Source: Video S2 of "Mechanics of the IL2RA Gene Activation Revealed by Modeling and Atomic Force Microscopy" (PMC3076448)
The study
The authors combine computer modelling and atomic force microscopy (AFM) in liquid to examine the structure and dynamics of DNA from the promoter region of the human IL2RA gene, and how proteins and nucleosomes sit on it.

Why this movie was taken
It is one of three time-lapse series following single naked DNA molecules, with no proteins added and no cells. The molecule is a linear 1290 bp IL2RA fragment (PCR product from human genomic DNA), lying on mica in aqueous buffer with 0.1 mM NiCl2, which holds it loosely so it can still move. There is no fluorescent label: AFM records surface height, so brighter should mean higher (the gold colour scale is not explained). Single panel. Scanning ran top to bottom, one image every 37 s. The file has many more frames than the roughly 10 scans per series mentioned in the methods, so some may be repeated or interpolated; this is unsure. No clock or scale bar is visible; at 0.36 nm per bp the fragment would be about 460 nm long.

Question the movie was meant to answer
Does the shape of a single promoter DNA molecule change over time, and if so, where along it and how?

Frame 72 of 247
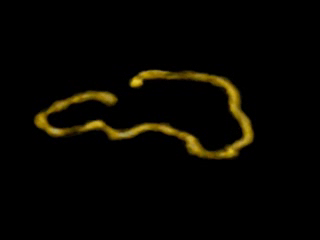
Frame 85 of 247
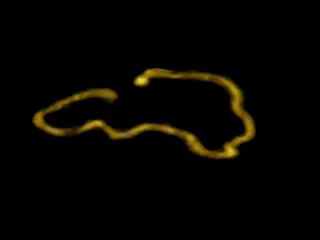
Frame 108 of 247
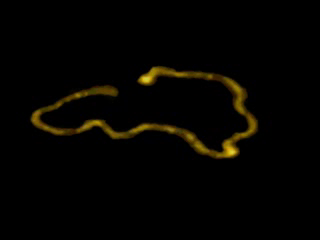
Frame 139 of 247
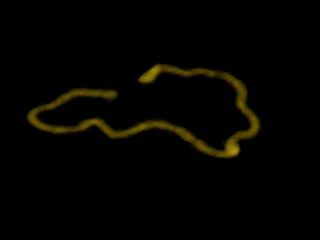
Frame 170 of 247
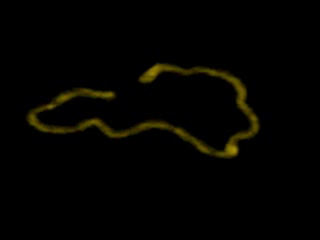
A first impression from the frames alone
The kink matures from an open zigzag into a compact curled knob, as if a bend collapses into a trapped fold or self-crossing. Seen: near frame 50 the site is a plain arc. By frames 99-108 it is a zigzag with separable limbs, by 141-155 a rounded blob, by 183-204 a compact knob on a slim neck, and by 225-247 a curled hook that bulges outward. It stays the highest feature while the rest of the contour dims, and it shifts a few nm without opening. Known: stiff DNA resists such tight bends, which are eased by local base-pair disruption or a soft sequence. Inference: the fold passes from an in-plane buckle to a self-overlapped or base-pair-disrupted hinge that is hard to reverse, while gentler bends relax. A surface defect or bound contaminant could look similar, although the visible limbs and the knob's movement make a fixed defect less likely.

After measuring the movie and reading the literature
DNA kink curling into a compact knob
One spot on a single promoter DNA molecule curls from a plain arc into a compact raised knob over several minutes; the source paper already shows this event and calls it a supercoil, though its own figures label the ends of what looks like this molecule in opposite ways.

What is missing comes first. No calibrated raw scans are available, so whether strands cross in the knob cannot be measured. The paper's own figures disagree about which end of this molecule is which, so its sequence position is uncertain.

A single linear piece of IL2RA promoter DNA, loosely held on mica, develops one conspicuous raised spot. At frame 50 it is a plain arc, at 74 a kink, at 98-110 a zigzag with a bright elbow, at 135-171 a rounded knob and at 247 a curled hook. The first reader saw this correctly. The spot stays near 0.37 of the contour from the hooked end in 14 of 15 traced frames.

Two cautions follow. Only 136 of 247 frames are distinct, and many are near-exact blends of neighbouring images, so smooth ripening is partly made by the movie. The growing prominence is partly display: the knob is already twice the duplex signal at frame 99, dips at 148, and later gains mainly because the rest dims by 67%.

The authors' panels, on a 0-1.5 nm scale, show the knob near the top and the duplex lower in all three later views. That favours DNA on top of DNA. Visible contour does not shorten, so a newly drawn-in large loop is not supported. A small coil or tight fold fits best. A flat kink blunted by the tip remains a serious rival, since the S3 kink is only 1.07-1.34 times duplex brightness. The knob moves partly with its limbs and partly beyond them, which does not exclude a particle on the DNA. Broken base pairs are untested, and 'hard to reverse' rests on no reopening in one movie.

A knob forms in two of three molecules: here and in S1 at frames 110-144. In S3 a zigzag at about -99 to -111 bp, using the paper's end labels, is present from the start and does not mature.

The paper reports this event: Fig S6 shows the molecule at four times and names a supercoil, and the text describes its changing geometry. Fig S6A labels the hooked end 3', placing the site near -55 bp, beside PRRII. Fig S3A''' shows what looks like the same molecule labelled the other way, which would put it near -390 bp. That weakens any claim that sequence sets this site, including the paper's. Opened papers on kinks in supercoiled circles, surface-stressed DNA and curvature-pinned plectonemes cover the alternatives. The remaining reinterpretation is undecided, so the score is low.

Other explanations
1. Sharp in-plane kink blunted by the tip, with no crossing: about 22%. For: separable limbs at f98-110, modest S3 kink, no contour loss. Against: knob near 1.5 nm in Fig S6B by eye.
2. Particle or contaminant bound to the DNA: about 11%. For: bright debris lies near the molecule in Fig S6A and in Fig S2A; motion cannot exclude a particle attached to the DNA. Against: it grows out of a zigzag with visible limbs, and a knob also forms in S1. A particle fixed to the surface is less likely but there is no drift reference.
3. Base-pair-disrupted hinge: compatible with the best explanation or with rival 1, so not given a separate share; neither seen nor excluded.
4. Display artefact alone: about 2%. The shape change is in the separately rendered panels of Fig S6B, but the smooth transitions and much of the late contrast are display.

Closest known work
PMC3076448 (source, opened at passages and figures): same molecule and event, described as a left-handed supercoil; nothing about the event itself is new here. Left over: the in-between frames, the lack of contour loss, and the conflicting end labels.
PMC7887228 (opened at passages): AFM in liquid and simulation show kinks and bubbles as hinges in negatively supercoiled minicircles; closed circles, not a linear fragment.
PMC8141082 (opened at passages): surface stress traps DNA with sharp kinks and compact supercoils; in air on lamellar films, DNA on mica described as smooth.
PMC6301789 (opened at passages): intrinsic curvature pins plectonemes, upstream of prokaryotic promoters; supercoiled DNA.
PMC4267637 (title and abstract only): AFM in solution of smooth bending versus kinking.

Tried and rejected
Grey ratio as a test of double height: rejected, uncalibrated and display-dependent. Contour loss as a sign of a loop: none; traced length instead rises 8%, probably thinner rendering and end tracing. Short-span (16 px) ends ratio: 1.01-1.07 even at the visible zigzag, so the smoothed trace cannot resolve the fold and its flat result does not count. First boxes for S1 and S3 missed the sites; redone, S1 used only at frames 110-144. Knob position in S1: trace took a shortcut (267 px total against 216-226 px from one end to the knob), so not used. First local-motion run crashed part-way, redone. My earlier draft misread the knob shift for f199-247 in a check as -4 px in x; it is -3 in x and -4 in y, and motion is now weak evidence only. My earlier draft also took the 3' label from Fig S6A without opening Fig S3. A single crossfade between distant keyframes fitted poorly (R2 0.43-0.44 at the middle of 1-50 and 50-99).

